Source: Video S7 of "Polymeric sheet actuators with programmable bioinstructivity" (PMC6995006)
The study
The authors culture human adipose-derived stem cells (hADSCs) on polymer sheets that can be programmed to change shape with temperature, and test how thermal and mechanical stimuli, separately or together, affect calcium signalling and differentiation.

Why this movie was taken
The polymer's own properties, such as crystallization and elasticity, depend on temperature, so the calcium experiment was repeated on glass, which does not actuate. The label "ΔT+ Δε-" means temperature change without mechanical shape change. Living hADSCs in competitive differentiation medium are loaded with Fluo-4 (green, brighter when intracellular calcium rises). Single panel, laser scanning confocal microscopy. The study's temperature cycle runs between 37 and 10 °C; a label at top left gives the temperature phase ("37 °C" in the first frame, "Heating" in the last). Images were taken every 5 s for a stated 18 min; no clock is printed, and the file's 229 frames would give about 19 min at that interval. Scale bar 50 µm.

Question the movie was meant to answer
Does intracellular calcium in cells on glass change during a temperature cycle, and if so, when and in which cells?

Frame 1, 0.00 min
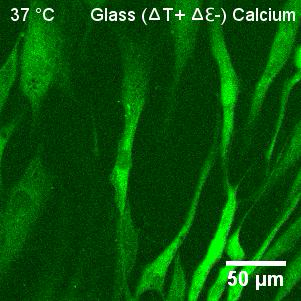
These adipose-derived stem cells are mesenchymal, fibroblast-like cells, here attached to rigid glass as elongated spindles with long tapering processes, many roughly aligned and some apparently touching neighbours. Such cells normally hold cytosolic calcium near 100 nM: SERCA pumps return it to the endoplasmic reticulum, and plasma-membrane pumps and exchangers expel it. Signals arise when IP3 receptors release stored calcium or membrane channels admit it, and in mesenchymal stem cells this often produces spontaneous oscillations that can influence differentiation. Cooling could raise calcium by slowing the ATP-driven pumps or by gating temperature-sensitive channels; rewarming would restore pumping. Because glass does not actuate, the experiment asks what temperature does without programmed stretch.

At 37 °C, the cells give a resting reference that already differs from cell to cell. Narrow spindles toward the lower centre and right shine strongly with Fluo-4, while broad, spread cells on the left are dim, one with a faint oval outline that is probably its nucleus. Fluo-4 is a single-wavelength dye, so these differences may reflect cell thickness, focal position or dye loading as much as calcium. One frame cannot separate a cell in mid-transient from one that is simply bright; changes within each cell will be the informative measure.

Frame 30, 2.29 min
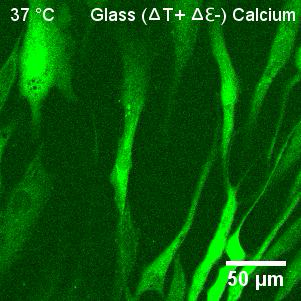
Individual cells are firing spontaneous calcium transients while still at a constant 37 °C, so signalling on glass does not need a temperature change to start. The cell at the left edge fires at about 0.95 min and is back near baseline by 1.5 min. The long central spindle rises at about 1.4 min, its broad upper end following its body by roughly 10 s, and falls most of the way back by 2.3 min. The small lower-right cell climbs more slowly, from about 0.8 to 1.9 min, and its thin process brightens with it. The broad upper-left cell flares only now, out to its tapering tail.

Unchanged cell outlines and quick recovery argue for real calcium rises rather than focus or thickness changes. IP3-receptor release, perhaps with channel entry, probably drives each rise, and SERCA and plasma-membrane pumps the fall. The scattered timing, with many cells steady, suggests independent oscillators rather than one spreading wave. Dark round spots in the upper-left cell exclude dye, probably vesicles or lipid droplets.

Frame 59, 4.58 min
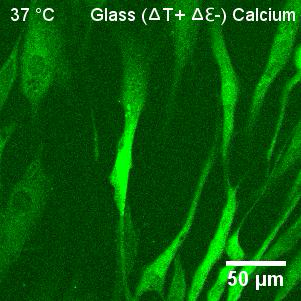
Calcium signalling in these cells repeats at constant 37 °C, each cell keeping its own rhythm. The left-edge cell fires again at 3.0 min, about 2 min after its first transient, with the same fast rise and half-minute fall. The long central spindle, near baseline from 2.7 to 4.2 min, fires again by 4.5 min, about 3.1 min after its first rise, with calcium also reaching its thin lower process. Adipose stem cells elsewhere also oscillate asynchronously, one at about 128 s per cycle (PMC4999807). This fits oscillators built on IP3-receptor release, then clearance and store refilling.

The upper-left cell recovers quickly, largely dimming by 2.8 min as its pumps clear calcium. Its nucleus, brightest at the peak, reappears as a dim oval; the central spindle's dim nuclear region fills in when it fires. Calcium probably diffuses through nuclear pores, where in other cells it can influence transcription.

The small lower-right cell declines over about a minute, while a right-edge process brightens more gradually. Any cooling effect must exceed this unsynchronised baseline activity.

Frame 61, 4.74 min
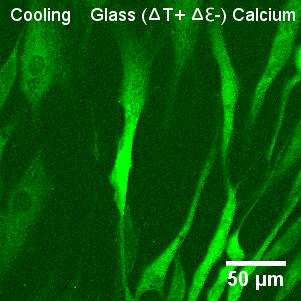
Cooling has just begun, and the cells show no shared calcium response yet. Most keep the Fluo-4 level they had at 37 °C. The central spindle is still in the transient it started before the label changed, so cooling did not trigger that rise. The medium and glass have probably cooled very little in these few seconds, so this says nothing yet about cold-sensitive channels or slowed pumps.

The central spindle's broad upper end is now brighter while its body stays high. The same end lagged the body by about 10 s in the first transient at 37 °C, so calcium is probably spreading along the cell again, by diffusion and further IP3-receptor release. The thin process to its left fades and vesicles in the upper-left cell lose a little definition, so a small focal shift, perhaps from thermal contraction of the stage or glass, may be starting. From here, local brightness changes are weaker evidence for calcium than whole-cell rises that later recover. How fast this spindle clears its calcium may show whether cooling slows the pumps.

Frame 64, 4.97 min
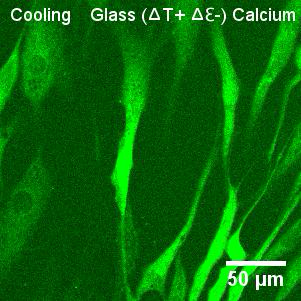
The cells still show no convincing shared calcium response to cooling. Most dim together until about 4.9 min and then brighten together within one 5 s interval, and the cell-free glass brightens with them, so this step is mainly a focus or detection change rather than synchronous calcium release. The apparent rises in the lower-right spindles therefore cannot be counted as calcium signals yet.

The cell at the left edge does fire. It brightens along its body and up its pointed tip, far more than the broad cell beside it, which barely changes once the field-wide step is allowed for. It also fired at about 0.95 and 3.0 min, so this third transient arrives about 2 min after the second, just when its own rhythm predicts. Cold need not be invoked: its stores have probably refilled and released again on schedule.

The central spindle remains high, its brief dip matching the field-wide one. Its calcium is probably still elevated, but slowed pumping cannot be inferred, because its first transient at 37 °C was also prolonged.

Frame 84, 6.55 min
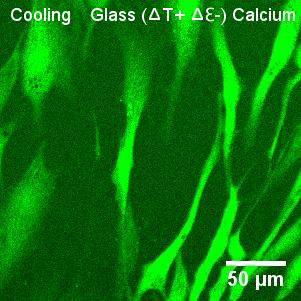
Cooling now coincides with calcium rises in many cells, the closest thing so far to a shared response. The upper-left, top-centre and lower-centre cells rise first, by 5.5 min, about 0.8 min into cooling. The lower-left cell and the cell below the central spindle follow by 5.7 min, and the upper-right spindle not until about 6.4 min. Cell-free glass brightens only slightly, far less than these cells, and others fall, so focus or detection cannot explain this. The order shows no travelling front; each cell probably reaches its own release threshold as temperature drops.

Slower pumping could raise cytosolic calcium and sensitise IP3 receptors, or cold-sensitive channels could admit it; the movie cannot separate these. Recovery now differs between cells. The cell below the central spindle loses most of its rise within about 40 s, so its pumps still work well. The upper-left cell is only partly dimmed a minute after firing, its nucleus still filled, slower than at 37 °C, which fits weakened clearance or continued release, though cooling also alters Fluo-4 binding.

The left-edge cell has returned near baseline, completing its transient, and the central spindle declines slowly.

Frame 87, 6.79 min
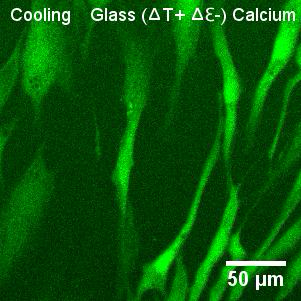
The cells show no resolvable new calcium event over these 15 s. All of them brighten up to 6.71 min and then dim together within one 5 s interval, and cell-free glass does the same, so this is a detection or focus change rather than shared release and clearance. The biology agrees: these cells took tens of seconds to clear calcium even at 37 °C, and cooled SERCA and membrane pumps should not empty every cell at once.

The upper-left cell's apparent dimming therefore says nothing yet about its pumps. The upper-right spindle still stands out, so its calcium is probably still raised. With less saturation, the lower-centre spindle is brightest where its body narrows into its process, but this could be cell thickness as much as locally high calcium.

The cooling response noted earlier still rests on cells changing in opposite directions, but its amplitudes and slower-recovery reading are now less secure.

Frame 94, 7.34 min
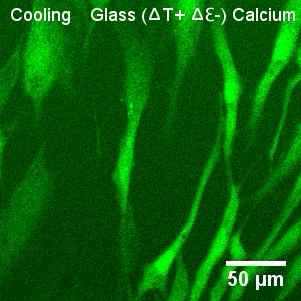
Calcium rises in one more cell during cooling: the broad process entering from the right edge, dim until about 7.0 min, brightens over roughly 20 s, and its signal reaches down its taper toward the neck of the spindle below. The cell-free glass also brightens slightly, but neighbouring spindles change far less, so detection alone cannot explain it. A focal shift could contribute, because fine processes elsewhere fade. This rise could reflect channel entry or store release outpacing slowed pumps. It comes later than the earlier responders and without a wave from them, which again suggests cell-by-cell thresholds.

The left-edge cell stays flat at about 7.0 min, when its 2 min rhythm predicted a fourth transient. Cold may already be slowing its IP3 production or store refilling.

The upper-left cell is still bright about 1.8 min after its rise, whereas at 37 °C it recovered in under a minute. This sustained signal revives the slower-clearance idea, although repeated release or cold-altered Fluo-4 would look similar. The cell below the central spindle holds level just above the glass, its own rise already over.

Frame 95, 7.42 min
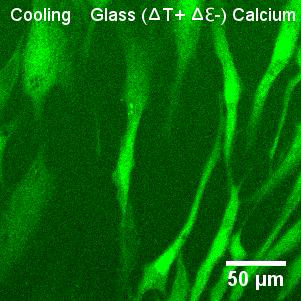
The process from the right edge is still filling with calcium. It brightens more in these 5 s than any neighbour, and its faint tip can now be followed almost to the narrow neck of the neighbouring spindle. Calcium may be reaching this thin end by diffusion or further store release, but part of the gain is focal or detection change: nearly every cell and the cell-free glass brighten together, and vesicles in the upper-left cell sharpen.

The neighbouring spindle brightens no more than the rest of the field. The near-contact at its neck therefore gives no evidence that calcium or a messenger passes between the two cells.

The upper-left and upper-right cells stay bright, consistent with sustained calcium during cooling, and the upper-left nucleus remains filled, as it was at the peak of its transient. No cell starts a new transient or visibly recovers, but 5 s is too short to measure pump speed.

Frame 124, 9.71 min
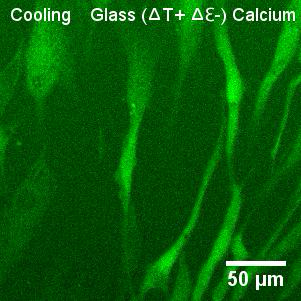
The cells are passing from the cooling-associated rise into a slow decline, with no new calcium transient evident. One recovery is clearly cell-specific: the process from the right edge peaks at about 7.6 min and fades at once, losing half its rise in about a minute while its neighbours still hold level. Its clearance therefore works in the cold. The left-edge cell, which fired every 2 min at 37 °C, stays silent.

The upper-left cell stays bright until about 8.4 min and then fades gradually, nearly three minutes after its rise, compared with under a minute at 37 °C. Its nucleus is still filled at 9.7 min, as is the central spindle's, so calcium probably remains raised in both. The upper-right spindle dims after about 8.3 min. The lower-left cell fades enough for its nucleus to reappear as a dim oval, as in recovering cells earlier.

Cold-slowed SERCA and membrane pumps, still working, could produce this uneven clearance, and cold may quiet the oscillators by slowing IP3 production and store refilling. However, from about 8.5 min even the glass dims and vesicles blur, so focal drift and bleaching probably contribute.

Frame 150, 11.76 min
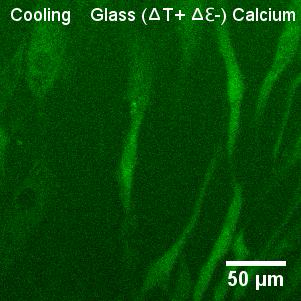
The cells continue their slow decline and fire no new transient in these two minutes of cooling, so the oscillators active at 37 °C still appear quiet. Cold probably slows IP3 production and store refilling, while weakened SERCA and membrane pumps gradually lower cytosolic calcium.

The nuclei give the best cell-specific evidence, because each is compared with its own cytoplasm. The upper-left nucleus turns from brighter than its surroundings to a dim oval, about six minutes after that cell fired, and the lower-left one becomes clearer. The central spindle's nuclear region stays filled, unlike its resting dim band, so the transient that began before cooling has probably never fully ended there. The lower-centre spindle, which rose by 5.5 min, starts about as bright as the spindle to its right but ends clearly dimmer, so it may be clearing its cooling-associated calcium faster.

Almost every cell and even the glass darken smoothly, so bleaching, focal drift or weaker detection must account for part of the loss. Rewarming could show whether the oscillators recover.

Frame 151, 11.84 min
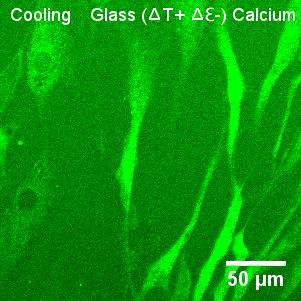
The cells almost certainly did not release calcium together here. Every cell brightens within one 5 s interval and the cell-free glass brightens even more in proportion, while vesicles and nuclear edges sharpen, so the image was probably refocused with detection raised. The nuclei support this: those of the upper-left and lower-left cells stay dark ovals, whereas the upper-left cell's nucleus filled with signal when it fired.

The central spindle differs. Even in this sharper view its nuclear region is filled rather than showing its resting dim band, so its calcium is probably still raised about seven minutes after it fired. Slowed pumps or continued release could hold it up.

The view also shows cells still spread and attached after about seven minutes of cooling, with long processes intact and no blebbing or retraction. The right-hand spindle's thin neck nearly reaches the cell below, a possible contact but no evidence of signalling. Lost focus clearly explains part of the preceding decline, but the upper-left nucleus looks just as emptied when refocused, so some calcium clearance there was real.

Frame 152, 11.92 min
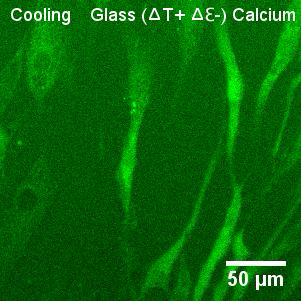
The cells almost certainly did not clear calcium together in these 5 s. Every cell dims at once, the cell-free glass loses signal too, and SERCA and membrane pumps, slowed further by cold, could not empty thick and thin cells in step. The 11.84 min brightening and this fall are therefore both focus or detection changes, and neither frame gives a secure calcium level.

The organelle-like specks at the central spindle's neck stand out again as its thin lower process fades, perhaps because the focal plane has moved up into the cell bodies or simply because there is less haze. The specks may be dye trapped in lysosomes or similar compartments.

With less saturation, the right-hand spindle is brightest at its widest part, probably reflecting cell thickness more than a local calcium store. The upper-left and lower-left nuclei remain dim ovals, so neither cell shows the nuclear filling of a strong transient. The central spindle's nuclear region is still filled, so its calcium probably remains raised, but no cell starts a new transient and the oscillators still look quiet in the cold.

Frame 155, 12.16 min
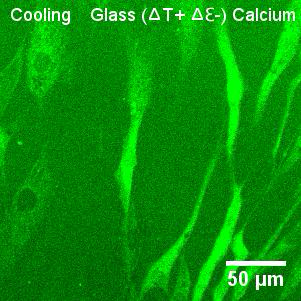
The cells show no convincing new calcium release here; the oscillators active at 37 °C still appear quiet after about 7.5 min of cooling. Every cell brightens stepwise over 15 s, but the cell-free glass brightens too, so a focus or detection change explains most of it. A modest shared rise from cold-slowed pumps cannot be excluded, though it would not brighten bare glass. The lower-left nucleus stays a sharp dark oval, and the upper-left cell's nucleus also remains distinct, without the filling that accompanied its strong transient.

The central spindle's nuclear region remains bright but no longer quite matches its body, so calcium may be starting to clear from that cell at last. Saturation in its body makes this a weak reading.

The hazy view resembles 11.84 min, so that frame was not an isolated excursion and brightness remains an unreliable guide to calcium here. The lower-centre spindle still trails its right-hand neighbour, consistent with its earlier clearance, while intact processes show that the cells remain spread and attached.

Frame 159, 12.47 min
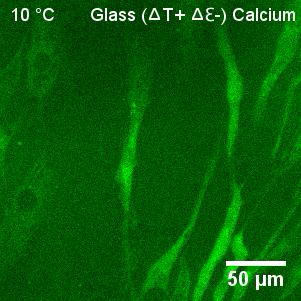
The cells reach 10 °C, at about 12.3 min, without firing any resolvable calcium transient, so arrival at the coldest temperature does not set off a shared release. They dim steadily over about 20 s, starting before the label changes. The cell-free glass darkens too, so focus or detection explains most of the loss, and no pump speed can be measured from it. The upper-left and lower-left nuclei stay faint dark ovals, without the filling seen in the upper-left cell's strong transient.

The central spindle's nuclear region is now slightly dimmer than the body just below it, after matching it through most of cooling. Its long-held calcium may therefore be starting to fall, about eight minutes after it fired.

At 10 °C, SERCA and membrane pumps should be much slower, but so should IP3 production and probably store leak. Balanced slowing could keep the oscillators quiet while residual calcium drains slowly, though weak signals would be missed at this brightness. The specks at the central spindle's neck may be dye in organelles. All the cells remain spread and attached.

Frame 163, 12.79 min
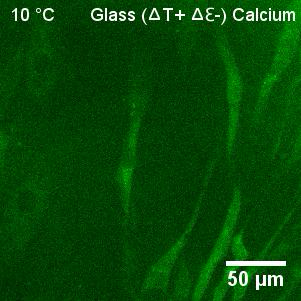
The cells still fire no convincing calcium transient in these first 30 s at 10 °C. Nearly all of them lose about a quarter of their Fluo-4 signal within one 5 s interval and about 40% by 12.7 min, then partly recover in the next frame. The cell-free glass follows both changes, and pumps this cold could not clear every cell at once, so this is a focus or detection change.

The central spindle changes in a way that uniform dimming cannot explain: its nuclear region, filled since it fired before cooling, now shows as a dim band against its body. Calcium has probably fallen there at last, about eight minutes after the rise, though a focal shift could help to reveal the band.

The upper-right spindle is a possible exception to the quiet. By 12.79 min it brightens more than its neighbours, which could be the start of calcium release or entry. However, bright specks, probably dye in organelles, appear at its neck just as thin processes fade and the left-hand nuclei blur, so a shift in focal plane is more likely. A true rise should persist and then recover on its own.

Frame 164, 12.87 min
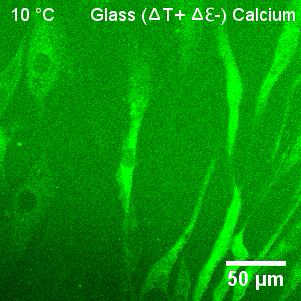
The cells almost certainly did not release calcium together at 10 °C. All of them brighten within one 5 s interval, but the cell-free glass brightens just as abruptly and unevenly, so a focus or detection change must dominate. The nuclei agree: those of the upper-left and lower-left cells return as dark ovals, and the central spindle keeps the dim nuclear band between its bright body and neck, a region that filled in whenever it fired. Persistence of that band through such a large brightness jump favours a real fall in its calcium rather than a passing focal effect. A small shared calcium rise could still hide beneath this jump.

The upper-right spindle no longer stands out from its neighbours, and the specks at its neck are lost as thin processes reappear, so its apparent rise at 12.79 min was probably a focal shift. Despite the extra haze, the cells can be seen to remain spread, with long processes intact, so early exposure to 10 °C has not caused visible retraction, and the oscillators still appear quiet.

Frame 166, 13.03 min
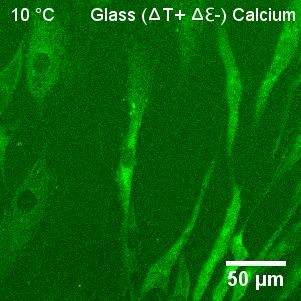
The cells stay quiet at 10 °C, with no whole-cell calcium rise over these 10 s. They all lose Fluo-4 signal, most of it within one 5 s interval and a little more in the next, but the cell-free glass darkens just as abruptly, so this is a focus or detection change rather than cold-slowed pumps suddenly clearing calcium.

With less haze, the lower-left cell shows its full spread body, tapering upper end and sharply dark nucleus. Its clearer outline is not a calcium rise, because its nucleus does not fill. The central spindle's nuclear band is now as dim against its body as at rest at 37 °C, so its long transient seems to be over and the cell holds little excess calcium in the cold.

The specks at the central spindle's neck reappear alongside its thin lower process, consistent with dye trapped in organelles. Long processes remain extended, so the cells tolerate this early cold without visible retraction; quiet oscillators probably reflect slowed store release and refilling.

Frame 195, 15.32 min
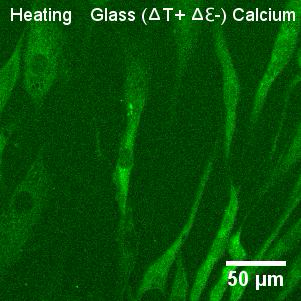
Rewarming seems to restart calcium signalling in one cell. Heating begins at about 14.0 min, and by 15.3 min the left-edge cell, silent through most of cooling, is brightening while its broad neighbour and the cell-free glass stay level. This is the cell that fired every 2 min at 37 °C, so warming has probably restored enough IP3 production and stored calcium for it to start another transient, although one rising edge cannot yet prove it.

At 10 °C the right-hand spindle instead loses signal until about 13.7 min, more than its neighbours, and its nucleus appears as a dim oval. It is probably clearing residual calcium, so its pumps still work slowly at the coldest point. From about 14.3 min it turns and climbs gently, as do the lower-centre and small lower-right cells, while the left-hand cells do not. Channel entry or store leak recovering before the pumps could cause this, but fine processes nearby also sharpen, so focal drift could contribute.

The central spindle's nuclear band and the lower-left nucleus stay dim, without strong transients. The cells remain spread, so the cold exposure caused no visible retraction.

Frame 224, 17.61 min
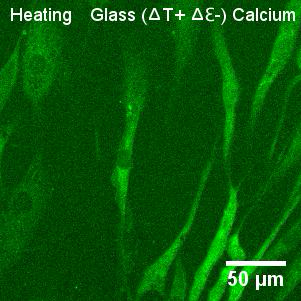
The left-edge cell completes a calcium transient as the cells rewarm, so at least one oscillator has restarted. Its Fluo-4 signal above the glass roughly doubles by 15.6 min, holds to about 15.9 min and mostly recovers by 16.4 min, while its broad neighbour and the glass barely change. The rise is smaller and about twice as long as at 37 °C, as expected if release and pumping are still slowed, though bleaching could also lower its size.

Several right-hand cells raise their signal more slowly. The right-hand spindle and the small lower-right cell climb steadily, and from about 16.4 min the spindle just right of the lower-centre one brightens faster along its body, as does the diagonal process beyond it. The lower-centre and left-hand cells change little, so this is not uniform detection gain. Slow channel entry or store leak ahead of full pump recovery could explain it, but fine processes on the right sharpen too, so focus remains a rival.

A strand now appears to join the right-hand spindle's neck to the brightening cell, supporting contact but not signal transfer. The central spindle's nuclear band stays dim, and its oscillator has not restarted.

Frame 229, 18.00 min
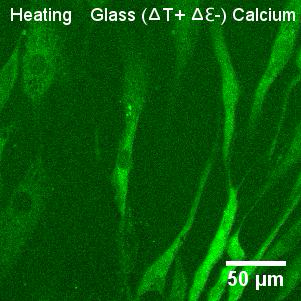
The spindle just right of the lower-centre one brightens along its whole body at its fastest rate since rewarming began, gaining about 15% above the glass in these 25 s, so its calcium is probably still climbing. The rise is smooth and has taken more than a minute and a half, unlike the abrupt spikes of the left-edge cell, so slow channel entry or store leak ahead of pump recovery is more plausible than a single burst of IP3-receptor release. This cell and the small lower-right cell also rose slowly at 37 °C.

The right-hand spindle continues its own gentler rise and has about doubled its signal above the glass since heating began, while the lower-centre, central and left-hand cells hold level. This difference argues against detection alone, but the responding cells lie together on the side where fine processes sharpened, so a focal tilt is not excluded.

The strand between the right-hand spindle's neck and the bright cell persists. Both cells are rising, the upper one having started earlier, yet neither shows a travelling front, so contact is supported but signal transfer is not. The clear lower-left nucleus and the central spindle's dim nuclear band show no strong transient there.

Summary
Adipose-derived stem cells keep cytosolic calcium low by pumping it into the endoplasmic reticulum and out of the cell; store release or channel entry raises it briefly. At 37 °C (0–4.7 min), several cells fired separate transients. The left-edge cell fired at about 0.95 and 3.0 min, and again on schedule at 5.0 min, just after cooling began; such cells elsewhere oscillate asynchronously, one every 128 s or so (PMC4999807). The central spindle fired twice, about 3.1 min apart, and the upper-left cell flared at 2.3 min and recovered by 2.8 min.

About 0.8 min into cooling, calcium rose in many but not all cells (5.5–6.5 min), with no travelling front, and a right-edge process followed at 7.0–7.6 min. Slowed pumps or cold-sensitive channels could explain this. Recovery ranged from under a minute to several minutes; the central spindle's nuclear region stayed filled until about 12.7 min. No convincing new transient followed through late cooling and 10 °C (12.3–14.0 min). During rewarming the left-edge cell fired again (15.3–16.3 min), and several right-hand spindles brightened gradually.

The cells moved sideways together by about 4 µm in the cold and largely returned, so focus drift probably shaped much of the slow dimming. The cells stayed spread throughout.

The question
The movie answers partly. Calcium very probably changes on glass: the upper-left, top-centre, lower-centre, lower-left and upper-right cells brighten early in cooling while other cells fade and cell-free glass stays much darker. This needs no programmed stretch. Cells on the study's non-actuating polymer sheet also brighten, nuclei most clearly, in the same phase. However, some cells were already firing at 37 °C, no constant-temperature control runs alongside, and Fluo-4 is itself temperature-sensitive, so cooling as the cause is likely but unproven.

Field-wide brightness steps, shared by bare glass at 4.9, 6.7 and 11.8–13.0 min, prevent a reliable calcium reading there. On heating, one cell fires a clear transient; the slower rises on the right are probable, but focus could contribute.

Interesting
1. The left-edge cell's 2 min rhythm stops in the cold, missing its beat near 7 min, and it fires once more about 1.3 min into rewarming, smaller and about twice as long. Cold may slow IP3 production or store refilling. Fairly sure of the pause and the late transient, less of the mechanism. Test: a ratiometric indicator with focus lock, a constant 37 °C control and longer recovery.

2. Nuclei fill during strong transients and stay filled far longer in the cold: about half a minute for the upper-left cell at 37 °C but some five minutes during cooling, and about eight minutes in the central spindle. Prolonged nuclear calcium could affect transcription relevant to differentiation. Fairly sure of the filling, less of its duration, because focus changed. Test: nuclear and cytosolic calcium sensors during cooling, with SERCA inhibition, calcium-free medium or TRP-channel blockers, then NFAT or CREB readouts.

3. By 18.0 min, the left-hand nuclei are darker ovals and the central spindle's neck specks stand out more than at 0 min. Dye may have left the cytosol for organelles, or resting calcium may be lower. Low confidence, because focus differs. Test: lysosome and ER markers, plus end-point ionomycin/EGTA calibration.

